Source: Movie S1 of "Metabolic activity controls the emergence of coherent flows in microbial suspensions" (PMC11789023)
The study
The authors seal dense suspensions of the motile, photosynthetic green alga Chlamydomonas reinhardtii in air-tight chambers, change the intensity of red light, and examine single-cell swimming and the behaviour of the whole population. Red light (about 660 nm) is used to exclude phototaxis. In a sealed chamber at reduced light, cells use up the dissolved oxygen.

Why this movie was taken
It is the top-view recording of a cylindrical chamber, 30 mm across and 1 mm high, at about 8 × 10^7 cells per mL. The strain is probably wild-type SAG 11-32b; the caption does not say. The protocol gives 10 min of high light first; light is lowered to 10^18 photons per m² per s right at the start of the movie. Imaging is by transmitted red light with no fluorescent marker; cells absorb light, so darker areas should hold more cells along the light path. Single panel; black surround lies outside the circular field. Printed clock 0 to 620 s, about 2 s per frame. Scale bar 5 mm.

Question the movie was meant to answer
Does the distribution of cells seen from above change after the light is lowered, and if so when, where and how?

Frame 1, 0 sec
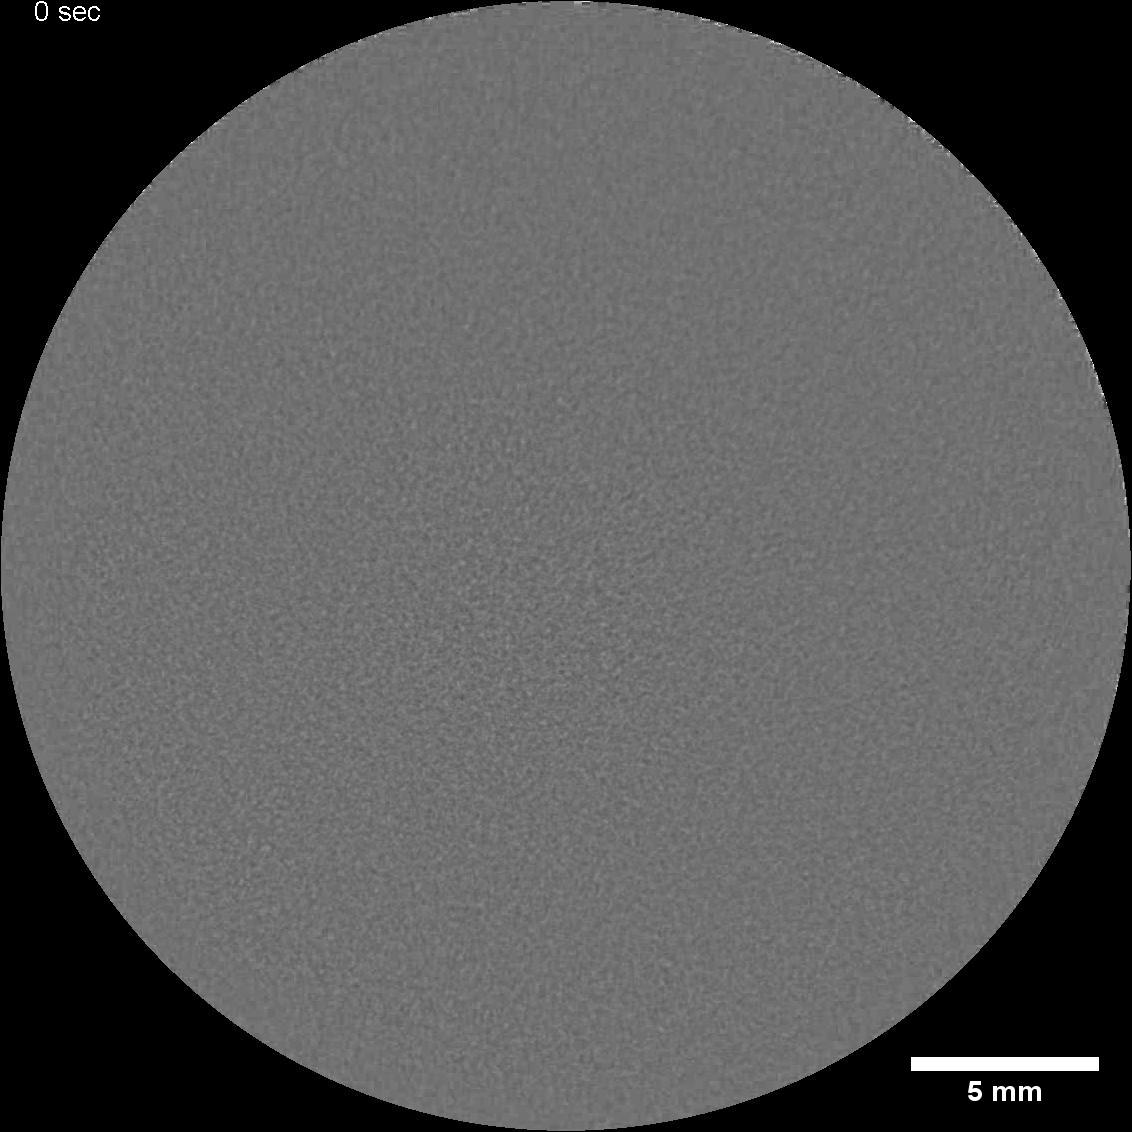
The chamber holds a sealed crowd of *Chlamydomonas reinhardtii*, single cells about 10 µm across that each pull themselves along with two beating flagella, typically at around 100 µm per second (PMC8633776). At this density, roughly 80,000 cells lie beneath each square millimetre, so the view reports cell number summed through the depth and not individual swimmers.

Each cell both makes and consumes oxygen: chloroplast photosystem II releases it in the light, while mitochondria respire it to make ATP, part of which feeds the flagellar dynein motors. With no gas exchange, the balance between the two sets the dissolved oxygen. Light has just been lowered; if photosynthesis now falls below respiration, this many cells could probably exhaust the oxygen within minutes. Cells also shade one another, so local crowding could alter local light and oxygen. The experiment asks whether the resulting metabolic shift changes swimming enough to rearrange the population. Red light removes phototactic steering as a simple explanation.

At present the cells look evenly spread from centre to wall, with no clumps, bands or convection plumes. That would fit a well-mixed population swimming in random directions after the bright period, but one frame cannot show motility, and the images appear to be normalised to this starting state, so part of the evenness is built in.

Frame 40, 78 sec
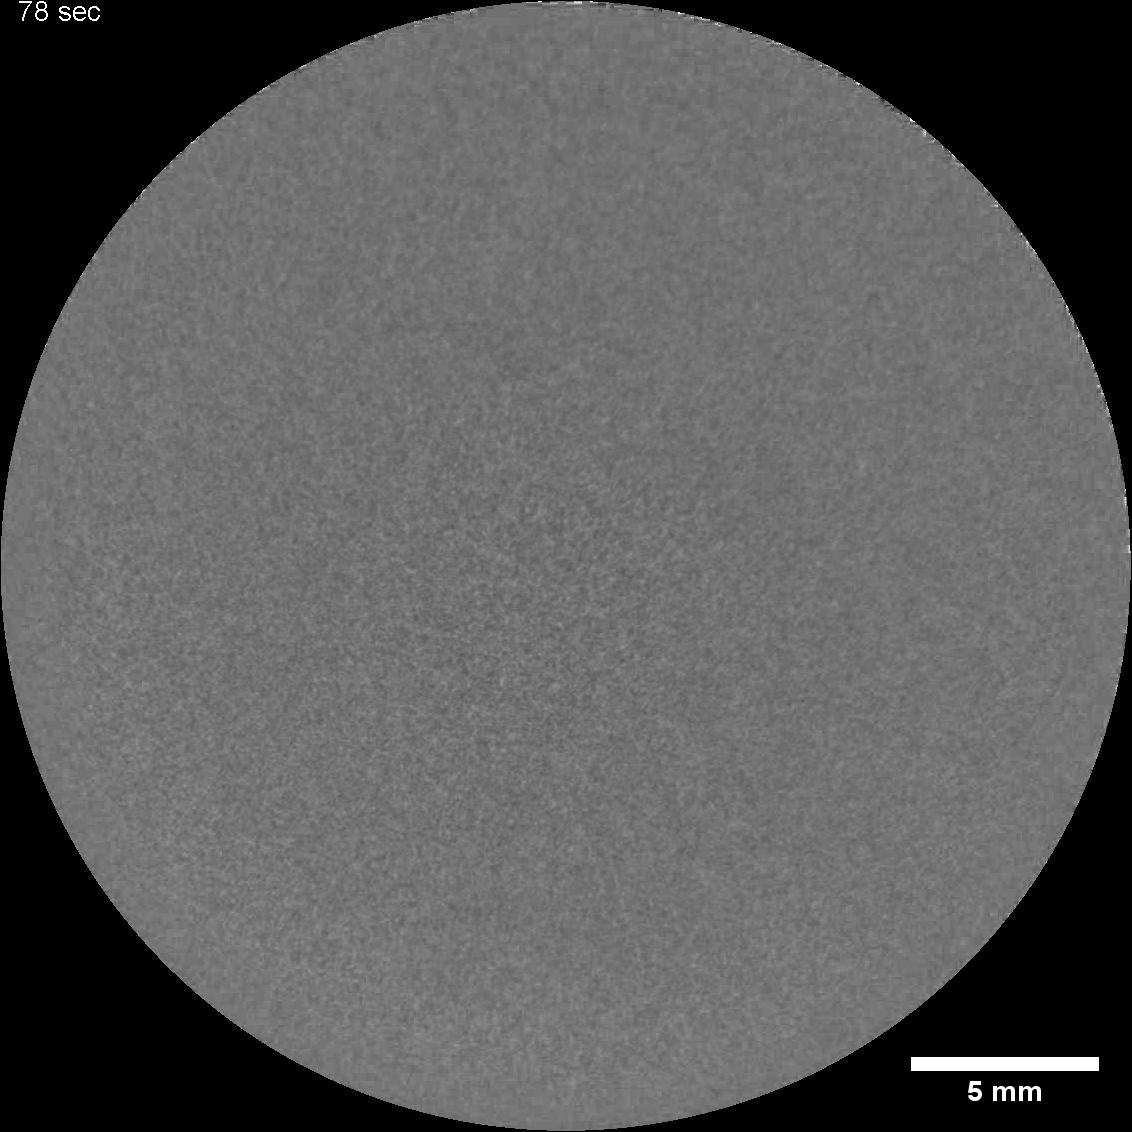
The cells remain spread throughout the chamber 78 s after the light was lowered, with no clump, band or cleared zone. A faint, smooth difference does build up from the very start: the middle ends up about 2% darker than the outer part. It has no edge and no clumps within it, so it could be a slow change in lamp profile or in cell absorbance as easily as a slight gathering, and it is not clear migration. The fine grain says nothing about swimming, because about half of it is a fixed pattern left by normalisation to the starting image.

Swimmers of this kind can typically spread over millimetres in this time, so the near-uniformity suggests that no strong directional bias or regional difference in speed has yet developed. The drop in photosynthesis itself should be almost immediate, so dim light alone has not visibly patterned the population. Respiration is probably still drawing on oxygen stored during the bright period; at this density, that reserve could last a few minutes. Oxygen is not measured here, so a delayed response remains only a prediction.

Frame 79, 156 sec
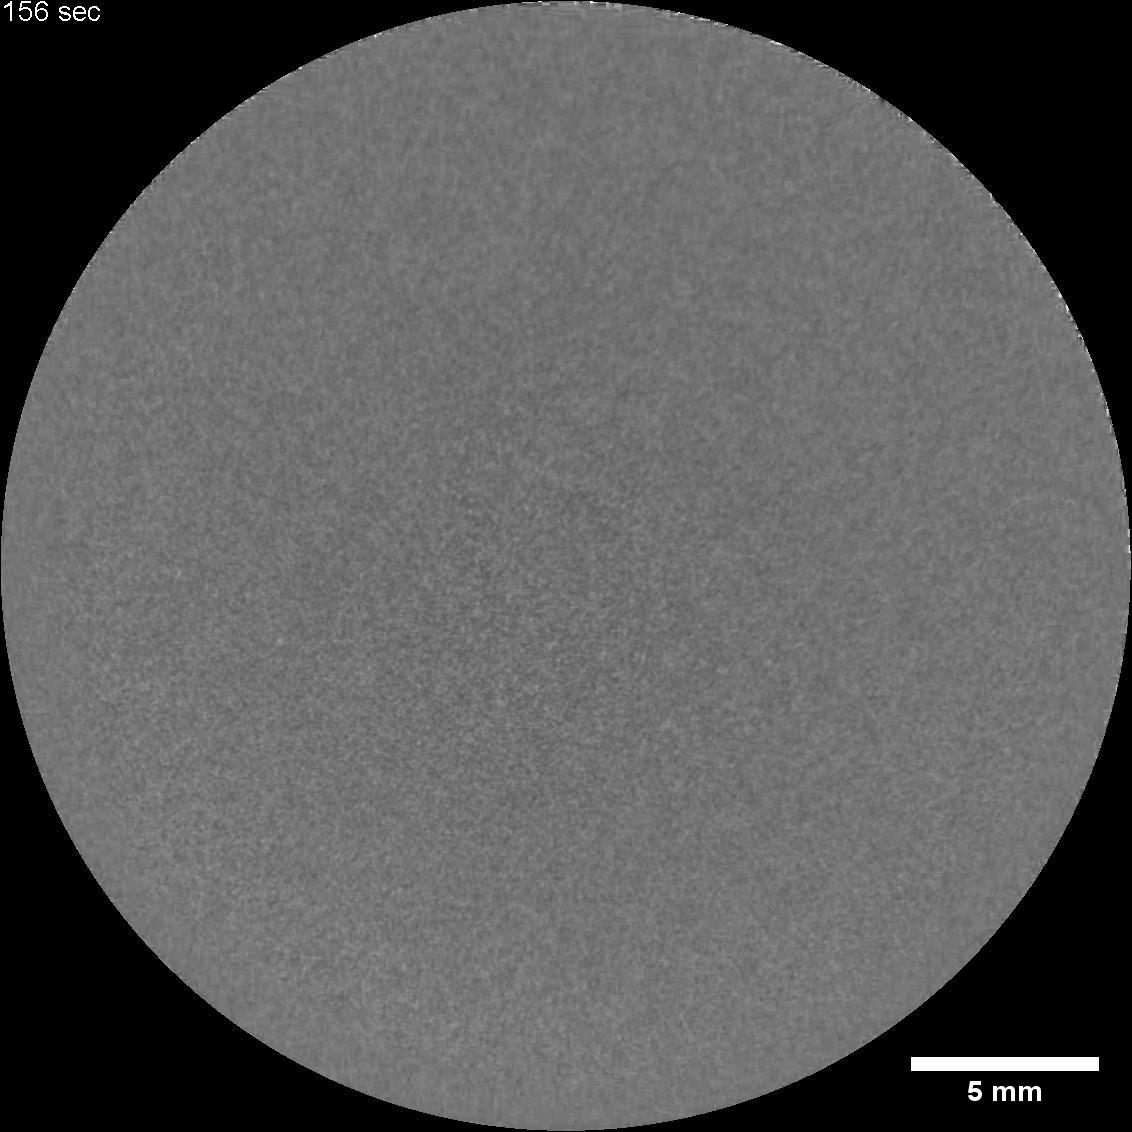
The population stays without pattern through 156 s: no clump, cleared zone or convection plume. The smooth darkening of the middle relative to the outer part continues, from about 2% at 78 s to about 3% now, but ever more slowly. It began with the recording and forms no boundary, so it is not the onset of a pattern; whether it is slow illumination drift, changing absorbance or a slight real gathering cannot be told. The view sums cells through the depth, so cells could have moved up or down within the 1 mm layer without showing here.

The continued delay weakens the idea that dim light patterns the cells directly, and leaves room for something that builds up or runs out. Oxygen is the likely candidate: a suspension this dense would probably use an air-saturated store within a few minutes, and more slowly if bright light had supersaturated the medium or dim-light photosynthesis still replaces some. In thin chambers of this alga kept fully supplied with oxygen, dim red light left swimming at about 100 µm per second, whereas without an outside oxygen supply it fell to about 63 (PMC8633776), so low oxygen slows cells and low light alone does not. Neither oxygen nor swimming speed is visible here.

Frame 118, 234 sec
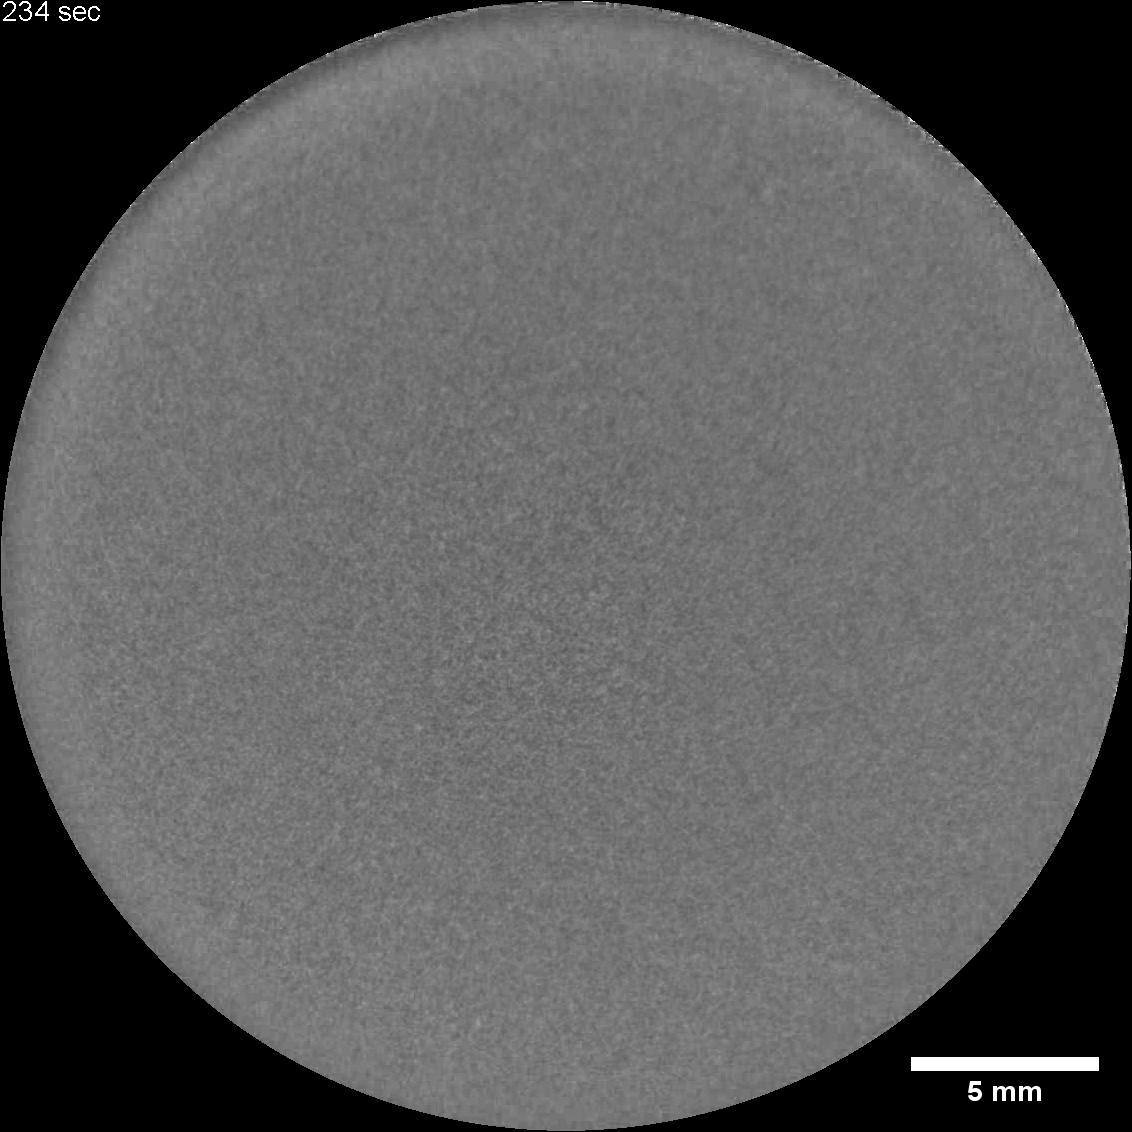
The population has begun to rearrange, and it starts at the wall. From about 216 to 220 s cells thin out along one arc while a darker edge appears beside them against the wall, and by 234 s this is a dense rim roughly half a millimetre wide with a depleted strip 1 to 2 mm wide just inside. The rim extends partway around the wall, strongest where thinning began; the opposite wall and the interior are still unchanged. This outlasts the flicker, so cells have moved sideways.

The paired rim and depletion, at about the 1 mm depth scale, suggest collective flow. *Chlamydomonas* tends to swim upward and is about 5% denser than water (PMC13014229), so a hidden top-heavy layer could build up. As oxygen runs low and swimming weakens, that layer could become unstable, drawing in neighbours and sinking along the wall as bioconvection. Attraction to oxygen leaking from the wall is a weaker alternative: in thin chambers with oxygen-supplying walls, this alga stayed dilute near the wall and gathered in the oxygen-poor centre (PMC8633776). The uneven start could reflect slight tilt or leakage; depth, flow and oxygen are not visible. The nearly four-minute delay fits metabolic depletion better than a direct response to light.

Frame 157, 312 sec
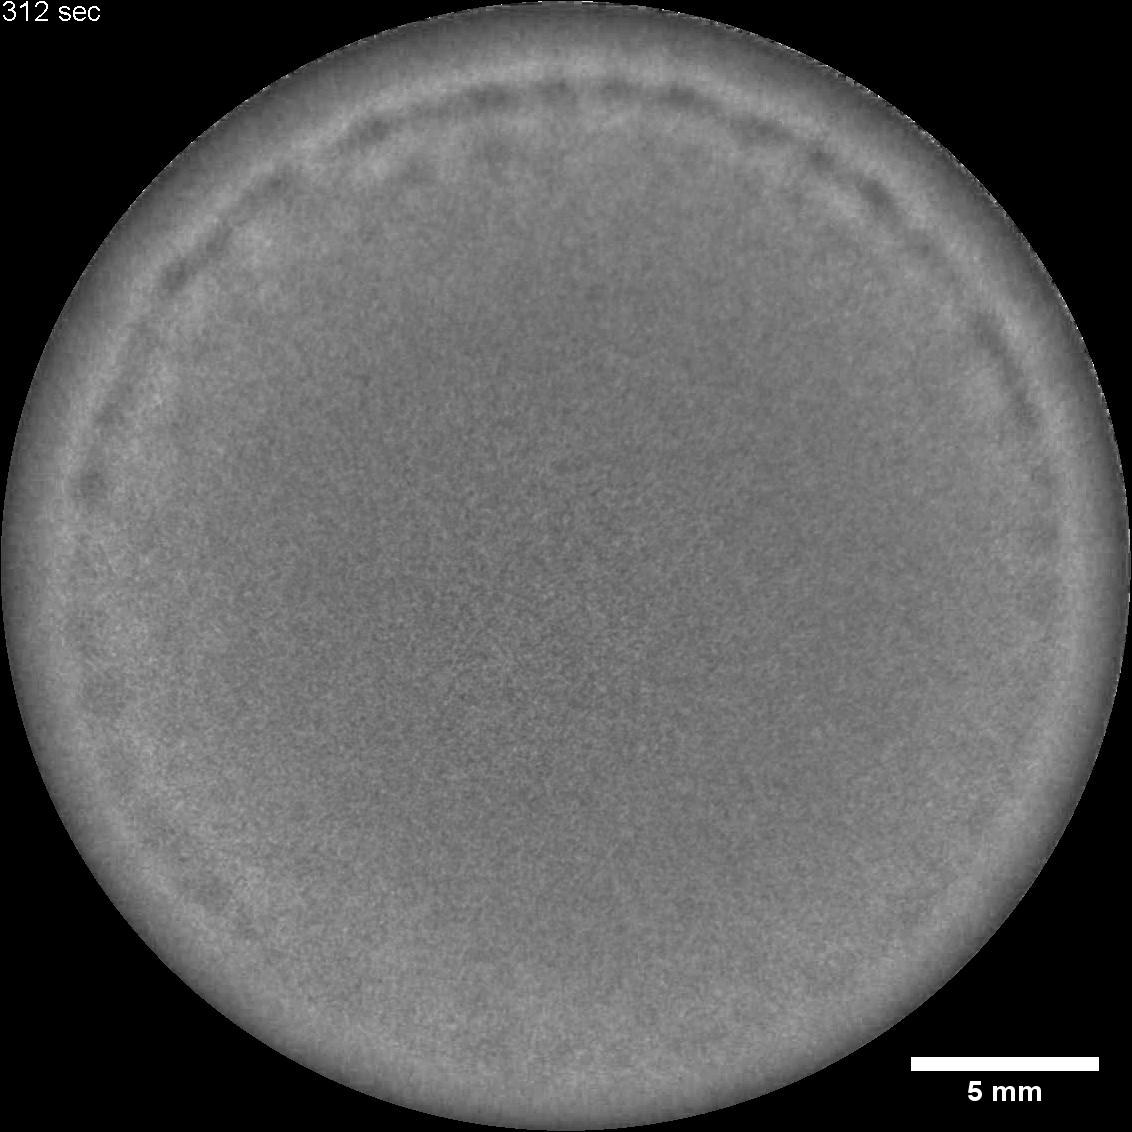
The reorganisation closes around the chamber and then repeats inward, as a suspension overturning from its edge would do. By about 272 s the dense rim lines the whole wall; on the early arc it is now about 1 mm wide with a depleted ring inside it. From about 275 to 285 s a second dense ring forms some 2.3 mm from the wall, clearest along the arc where thinning began, and it breaks into knots about 2 mm apart. The knots darken in place, so cells are probably being drawn in from both sides, leaving another thinned zone inside. The centre stays even.

Attraction to oxygen at the wall would explain the rim but not a second ring, so bioconvection gains support. Probably, upward-swimming cells had loaded the top, and once low oxygen slowed them that layer began to sink in places, each descending sheet seeding the next about two chamber depths away and then splitting into plumes. Sinking, swimming speed and oxygen remain unseen from above.

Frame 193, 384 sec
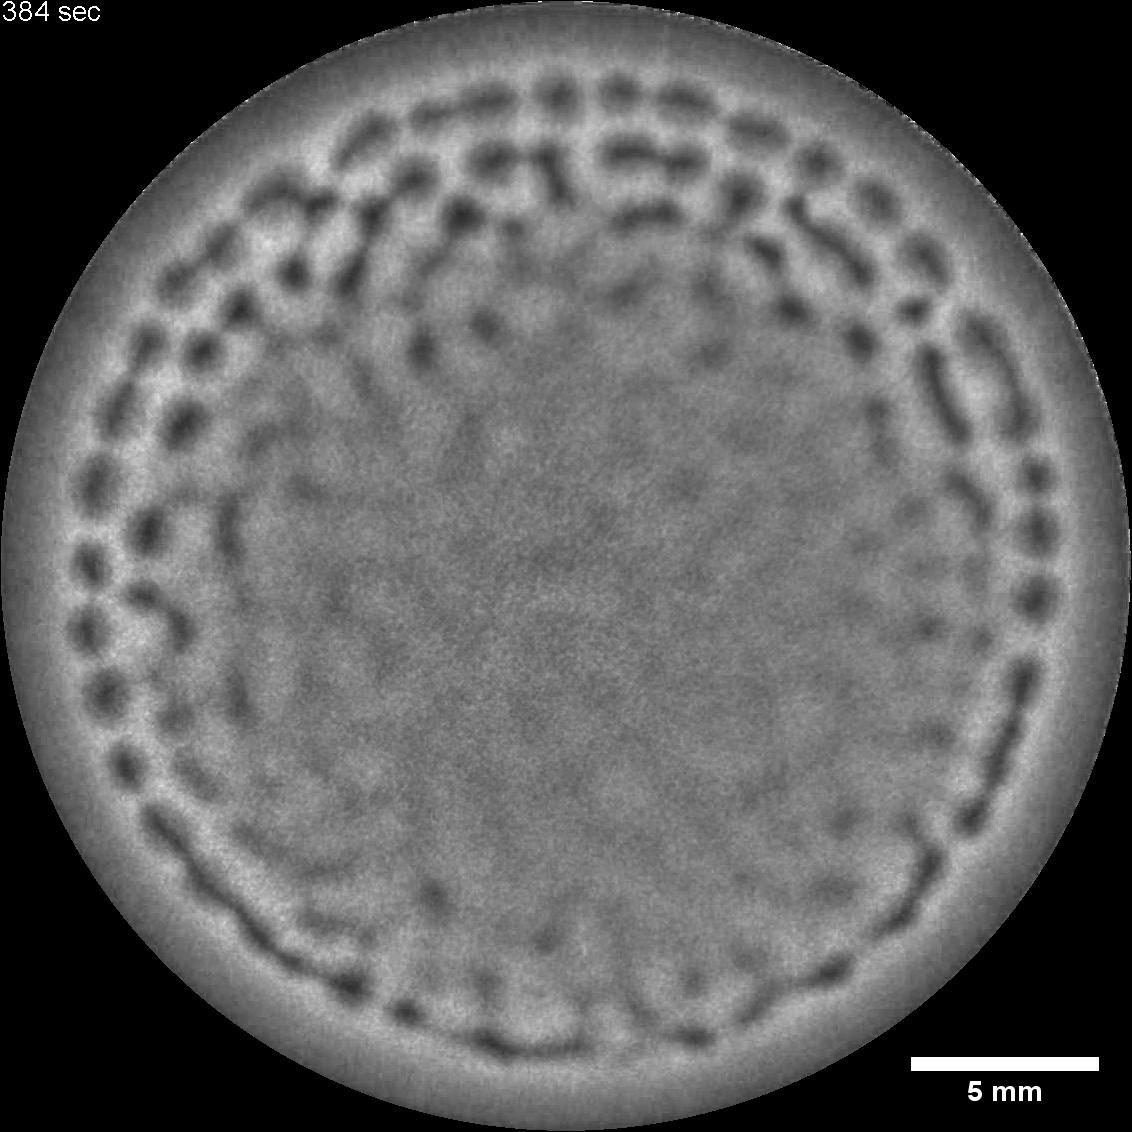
The overturning spreads inward while its first plumes mature. Cells along the ring 2.5 mm from the wall gather into separate plumes about 1.7 to 1.9 mm apart, each in a cleared halo. Behind the arc that started first, a second row emerges by about 348 s and a third by about 370 s, 1.6 mm apart. The opposite side lags by some 40 to 50 s, its ring still mostly a continuous band. New plumes darken in place, so a pattern of inflow spreads more than the plumes themselves travel.

By 384 s weak mottling reaches much of the interior, so the centre is probably near its own instability, not only seeded from the edge. Regenerating plumes would need cells that still swim upward, perhaps slowly, with low oxygen having limited motility rather than abolished it. Bottom-heavy cells can also be steered into downflow (gyrotaxis), focusing sheets into columns. Cells slowing in oxygen-poor clumps remains an alternative; sinking, speed and oxygen are not visible here.

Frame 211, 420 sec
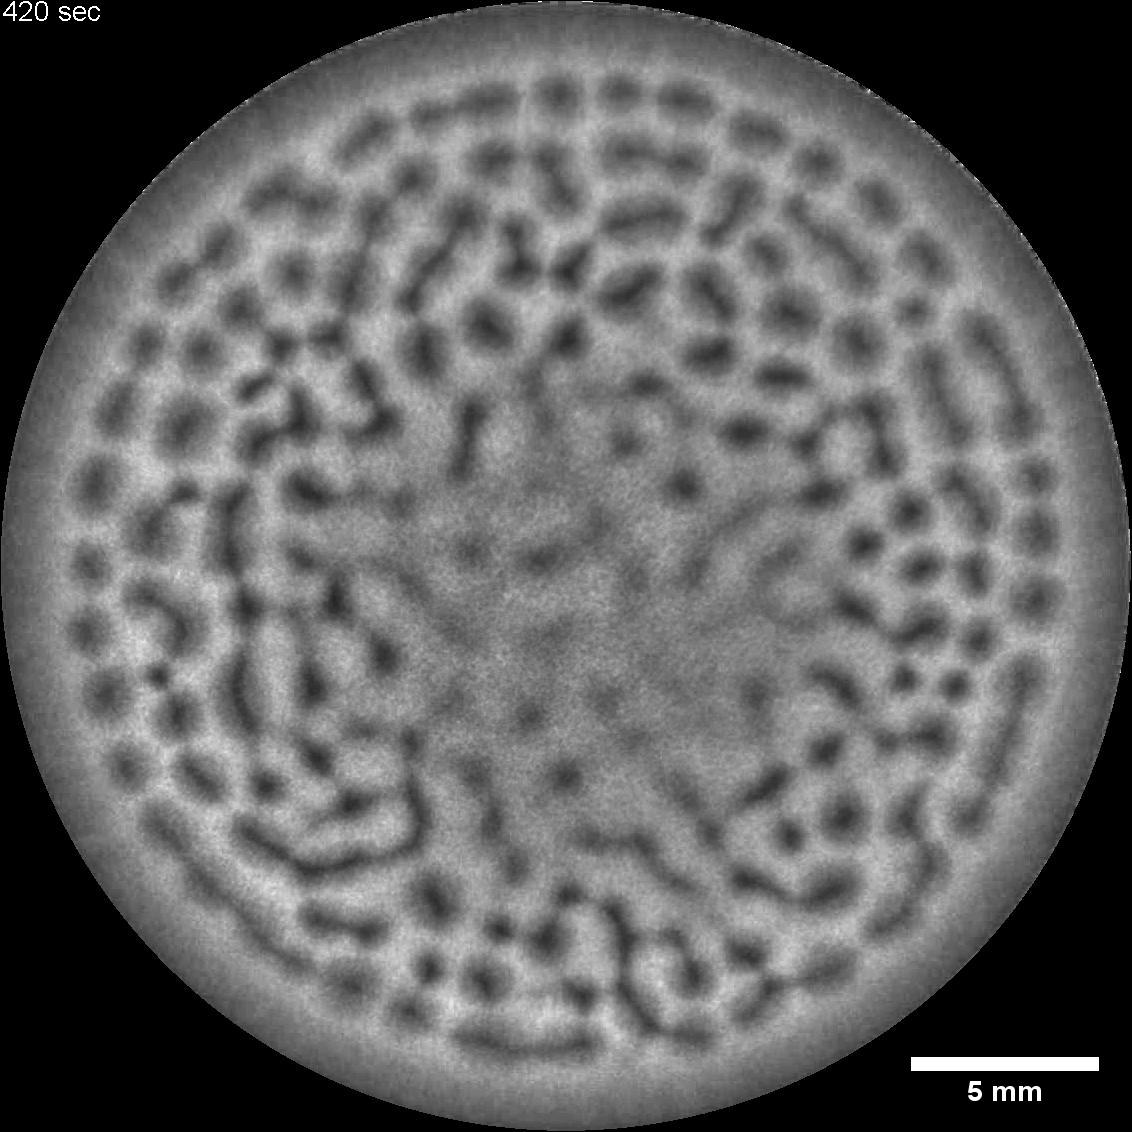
The instability now involves nearly the whole population. Along the arc that started first, rows of plumes have advanced from three to about five, reaching some 9 mm from the wall. On the lagging side several rows darken almost together between about 390 and 418 s. In the centre, isolated spots and short curved bands sharpen ahead of the rows, supporting the idea that this region is crossing its own threshold and not just being triggered by neighbours. Spacing stays near 1.5 to 2 mm. The study's side-view movie shows columns about 1.8 mm apart in a chamber roughly 2 mm tall, so depth alone probably does not set it.

Older plumes keep their places but broaden and pale, with cleared zones between them narrowing to thin borders. Probably, cells that sank are spreading near the floor, while cell-poor fluid rises along the borders. In that side view, dark columns about 0.6 mm wide near the roof widen to over 1 mm near the floor, which seen from above would make just such broad, soft-edged clumps. Broadening is therefore what maturing plumes would show and need not mean the cells have stopped circulating. Cells swimming sideways out of the plumes would look similar; depth, motility and oxygen are not visible here.

